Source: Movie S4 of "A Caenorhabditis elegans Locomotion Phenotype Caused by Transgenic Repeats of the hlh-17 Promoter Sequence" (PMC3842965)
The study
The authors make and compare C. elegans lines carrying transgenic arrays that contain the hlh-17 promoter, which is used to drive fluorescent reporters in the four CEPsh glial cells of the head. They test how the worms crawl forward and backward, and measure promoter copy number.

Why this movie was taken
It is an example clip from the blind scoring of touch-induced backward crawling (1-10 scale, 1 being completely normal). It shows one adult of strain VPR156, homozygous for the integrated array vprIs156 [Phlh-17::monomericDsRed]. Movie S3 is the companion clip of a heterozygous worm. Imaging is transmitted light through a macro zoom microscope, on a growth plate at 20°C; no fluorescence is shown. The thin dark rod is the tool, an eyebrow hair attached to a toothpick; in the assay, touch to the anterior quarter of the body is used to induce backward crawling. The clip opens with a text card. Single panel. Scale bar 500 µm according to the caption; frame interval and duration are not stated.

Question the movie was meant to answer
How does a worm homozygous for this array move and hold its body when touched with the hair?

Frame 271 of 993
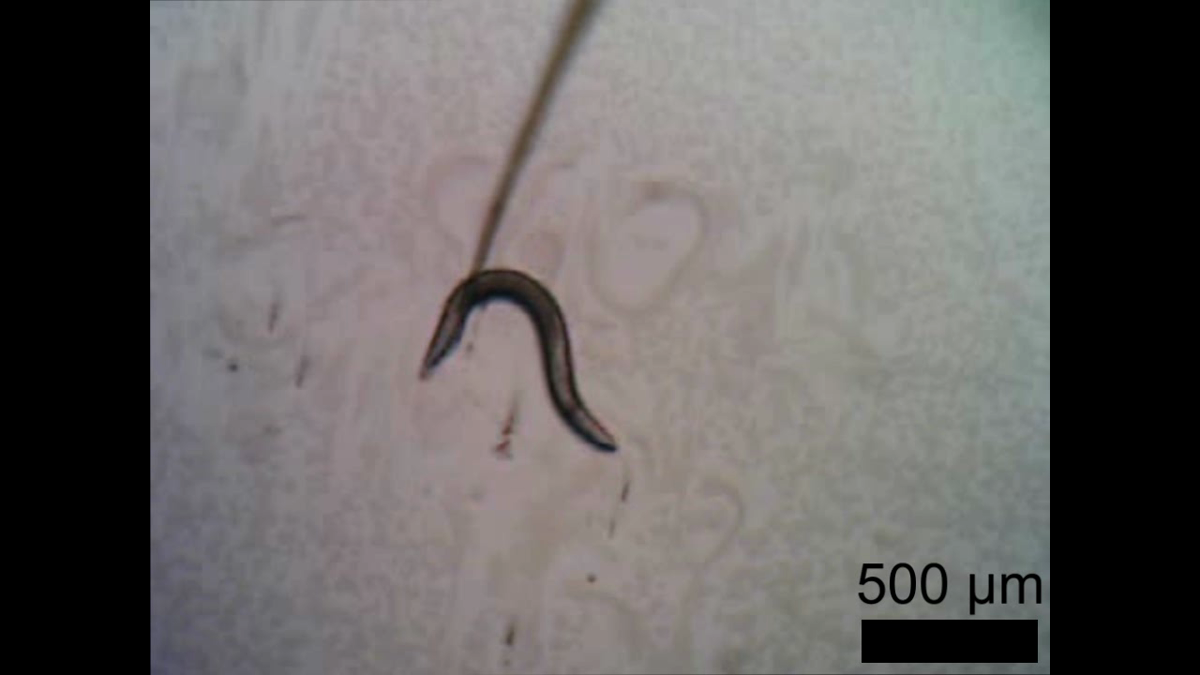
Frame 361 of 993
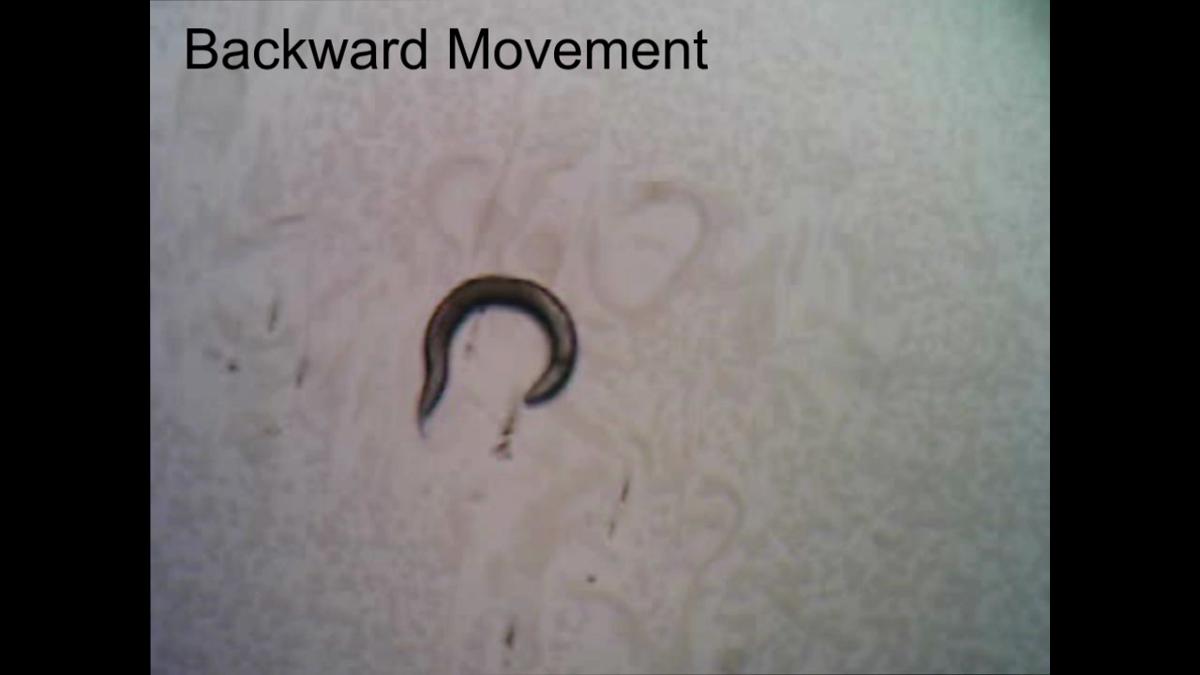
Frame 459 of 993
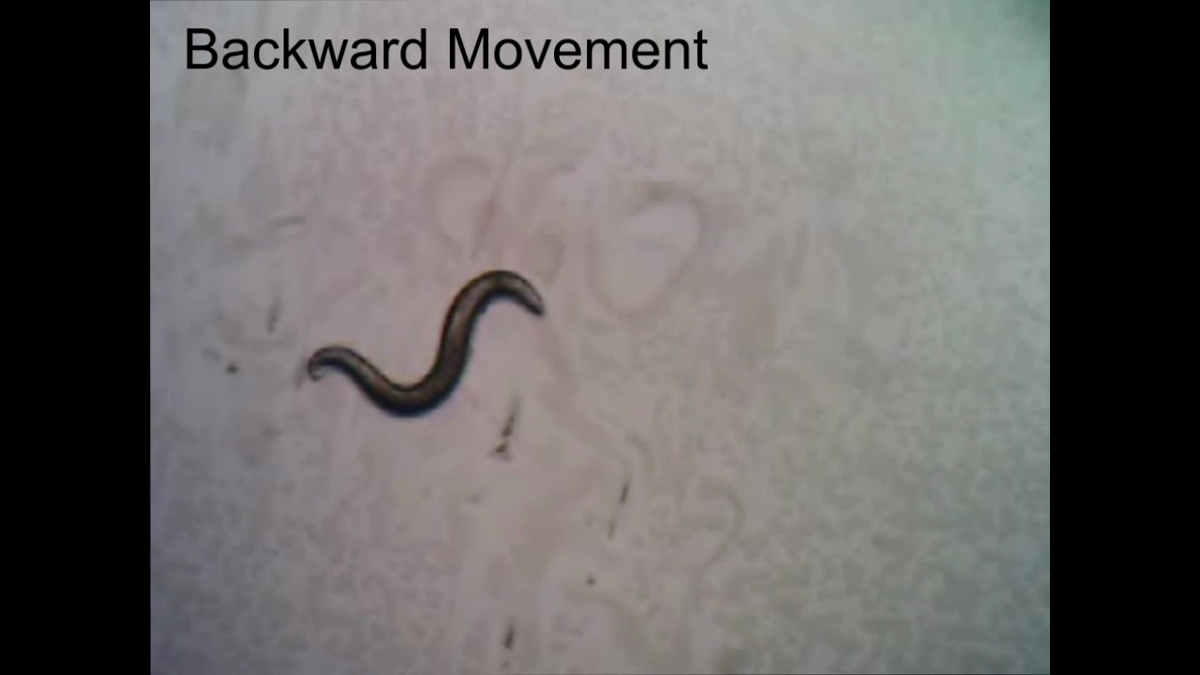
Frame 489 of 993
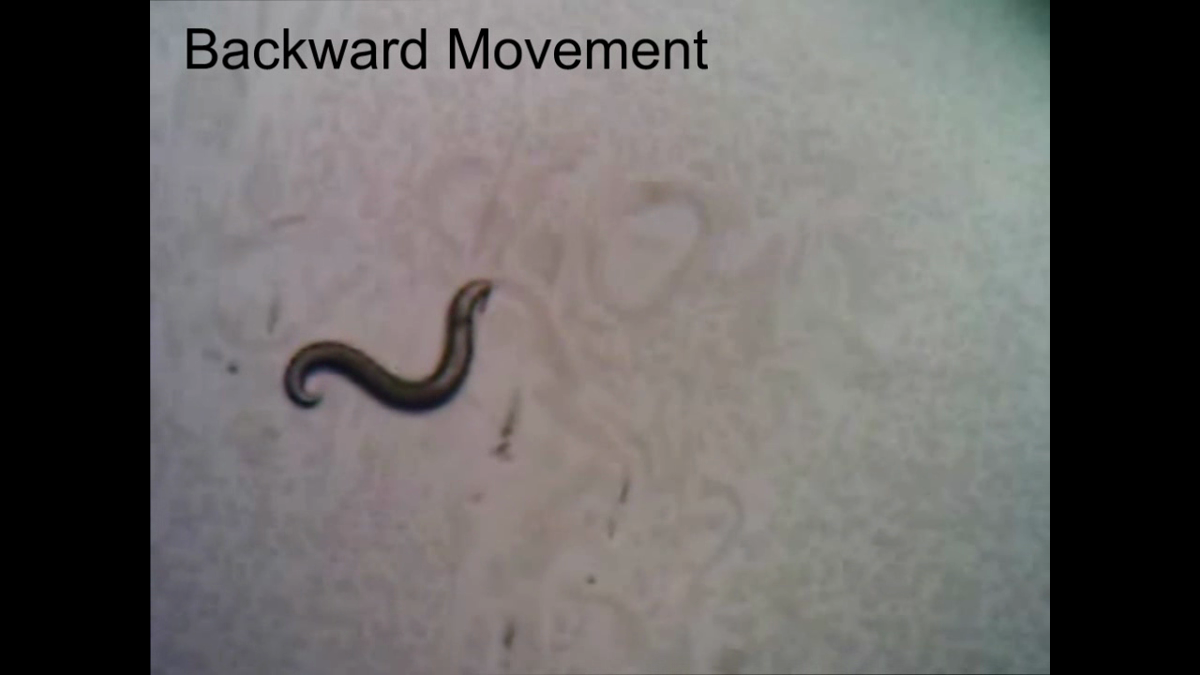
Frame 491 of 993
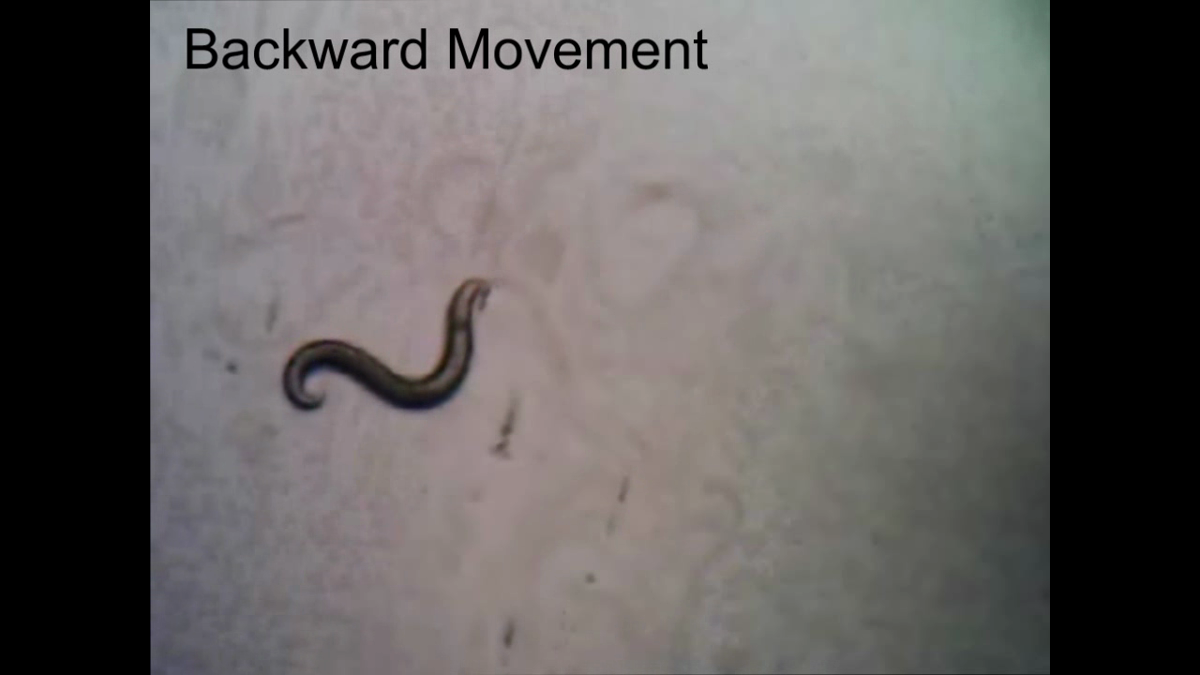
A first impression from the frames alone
A standing curvature offset may be added to an otherwise travelling wave. Seen in the frames: bends toward one side become hooks, loops or a C (361-369, 539-547, 763-794, 907-993). Bends toward the other side stay open, at most about a right angle (459-489, 643, 851). Bends still travel headward in reverse and tailward when advancing, with little slip. Inference: the rhythm may be intact, with a roughly constant one-sided muscle bias added to it. That differs from my notes' reading of a late or weak alternation. A constant offset would also make the opposite bend look late and shallow, so one fault could explain the tail loop, the neck hook and the final C. The two sides cannot be assigned as dorsal or ventral here. If the preferred side is ventral, the companion captions' ventral coiling would match.

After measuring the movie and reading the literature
Two backing worms bend with a one-sided bias
In all three reversals measured from two worms carrying many copies of a glial promoter, the body wave still travelled but leaned to one side, probably the belly side, so bends that way became hooks or a C; none of three reversals from two control worms leaned as far.

A worm crawls by sending alternating dorsal and ventral bends along its body. The first reader proposed that in this VPR156 worm the wave is intact and a constant one-sided bend is added. The decisive tests cannot be run here: there are two VPR156 worms, about one cycle per reversal, no marked ventral side and no recording from muscle. What follows describes these clips, from curvature measured in this movie and its three companions.

The one-sidedness is real. Mean curvature leaned to the same side in 330 of 330 usable frames. Bends on that side turned up to about 235 degrees; bends on the other reached about 120, against near-symmetry in three of three control reversals. The weaker bend is not as shallow as described: in the first reversal its peaks along the front half nearly matched the preferred side.

Is it an offset? In reverse, largely yes. A travelling wave plus a fixed offset beat both a wave alone and a wave with unequal sides in three of three VPR156 reversals, with offsets of 1.8 to 2.2 radians per body length. Control reversals gave 0.0, 0.7 and 0.1. One control measurement cuts the other way: N2 reached about 2.0 in a deep forward bend.

Three parts of the idea are not upheld. The offset is not standing: it grew in two of three reversals and held steady in the third. The final C has the largest mean curvature but not the largest fitted offset. Nor is the rhythm fully intact: the wave is longer than in controls, and some opposite bends never form. Forward crawling is ambiguous. The best-fit offset lies in the control range, as expected if coiling is confined to backing, but S4 never crossed zero in 110 forward frames and its offset depends on the assumed wavelength. Missed side-switching remains a serious rival.

The preferred side is probably ventral, from the paper's name for the phenotype. Cause is untested.

The paper already reports ventral coiling in reverse, with stills and scores but no curvature. Tonic bias is a known kind of effect: removing VD inhibitory neurons gives ventral bias (PMC3614513), and driving AS neurons gives dorsal bias while the wave continues (PMC6173582). UNC-55 loss strips inhibition from ventral muscle (PMC4980115), and the source names UNC-55 as a candidate; a link to this movie is inference. The addition is modest: in these two worms the backing defect looks more like a bias on a moving wave than tail paralysis alone.

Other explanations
1. Failed or late switching of bend side, with no offset: about 25%.
For: the positive phase is skipped in the neck at frames 390-430 and in the front half after 900; the wavelength is longer; the worm halts in a C. Against: positive bends travel tail to neck at near-normal strength in reversal 1, and no-offset fits are worse in 3 of 3 VPR156 reversals. With about one cycle per reversal the two cannot be fully separated, and both may be present.

2. Unequal gain of the two sides: about 10%.
For: it is level with or slightly ahead of the offset in the forward run. Against: it is worse in 3 of 3 VPR156 reversals.

3. Ordinary path curvature or a normal ventral turn after touch: about 5% for reversals, plausible for the forward run.
For: the N2 worm reached a fitted offset of about +2.0 in a deep forward bend late in its clip, as large as the VPR156 reversals; touch normally ends in a ventral omega turn (PMC3614513). Against: 0 of 3 control reversals show it.

4. Hair contact or segmentation artefact: about 5%.
For: the hair touches the worm in many frames, and closed loops were lost. Against: the sign holds in clean frames, and the same pipeline gives near-symmetric waves in N2 backing.

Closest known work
PMC3614513 (passages opened): nearest. Killing VD GABA neurons, which inhibit ventral muscle, makes worms circle ventrally; killing DD gives dorsal circling. It uses curvature kymographs for light-evoked deep turns and shows touch-evoked omega turns are ventral. Differs: no promoter array, and the bias is in navigation and turning.

PMC3842965 (source, opened). Same strain and the same ventral coiling in reverse. It does not measure curvature.

PMC6173582 (passages opened). Driving AS motor neurons gives a dorsal bias with raised average bending along the body while the wave continues; silencing or ablation gives uniform ventral activation. Same kind of bias, different cause.

PMC4980115 (passages opened). unc-55 mutants lose GABA synapses on ventral muscle. A possible mechanism, with no curvature match seen in the passages read.

PMC7986531 (passages opened). Shrinking and slow undulation in GABA mutants; no one-sided offset in those passages.

PMC5780044 (passages opened). A-type motor neurons as oscillators for backing; the terms searched found no one-sided offset.

PMC3353867 (listing only, not opened). mbl-1 loss of distal neuromuscular synapses.

Left as new. Only the curvature measurement in VPR156: in 3 reversals of 2 worms the coil fits a travelling wave plus an offset of about 2 rad/L.

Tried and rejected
- First segmentation lost hair-contact frames and the lower edge in S2 and S3; rebuilt with masks from the last good frame and re-acquisition after plate shifts. A check returned no output and was rerun per movie.
- S2 coil frames with self-contact could not be skeletonised, so S2's offset comes from 36 frames before the closed coil. S4 loop frames near 541-555 are mostly missing for the same reason.
- A constant mean across the whole movie: rejected, it varies from -1.3 to -3.9 between episodes.
- My first draft said the bias grows within reversals and is control-sized going forward. Both were too strong: growth in 2 of 3, and forward S4 is ambiguous.
- A short late forward piece of S2 (13 frames) gave an offset of -1.0, opposite to its coiling side. It is too short to count as a cycle but does not support a standing offset.
- A time-varying offset improves S4 reversal 1 little over a constant one (0.884 vs 0.865, free amplitude).
- Slip from distance to the first track: uninformative in reverse.
- Searches for unc-55 coiling behaviour found no open paper with a curvature decomposition.

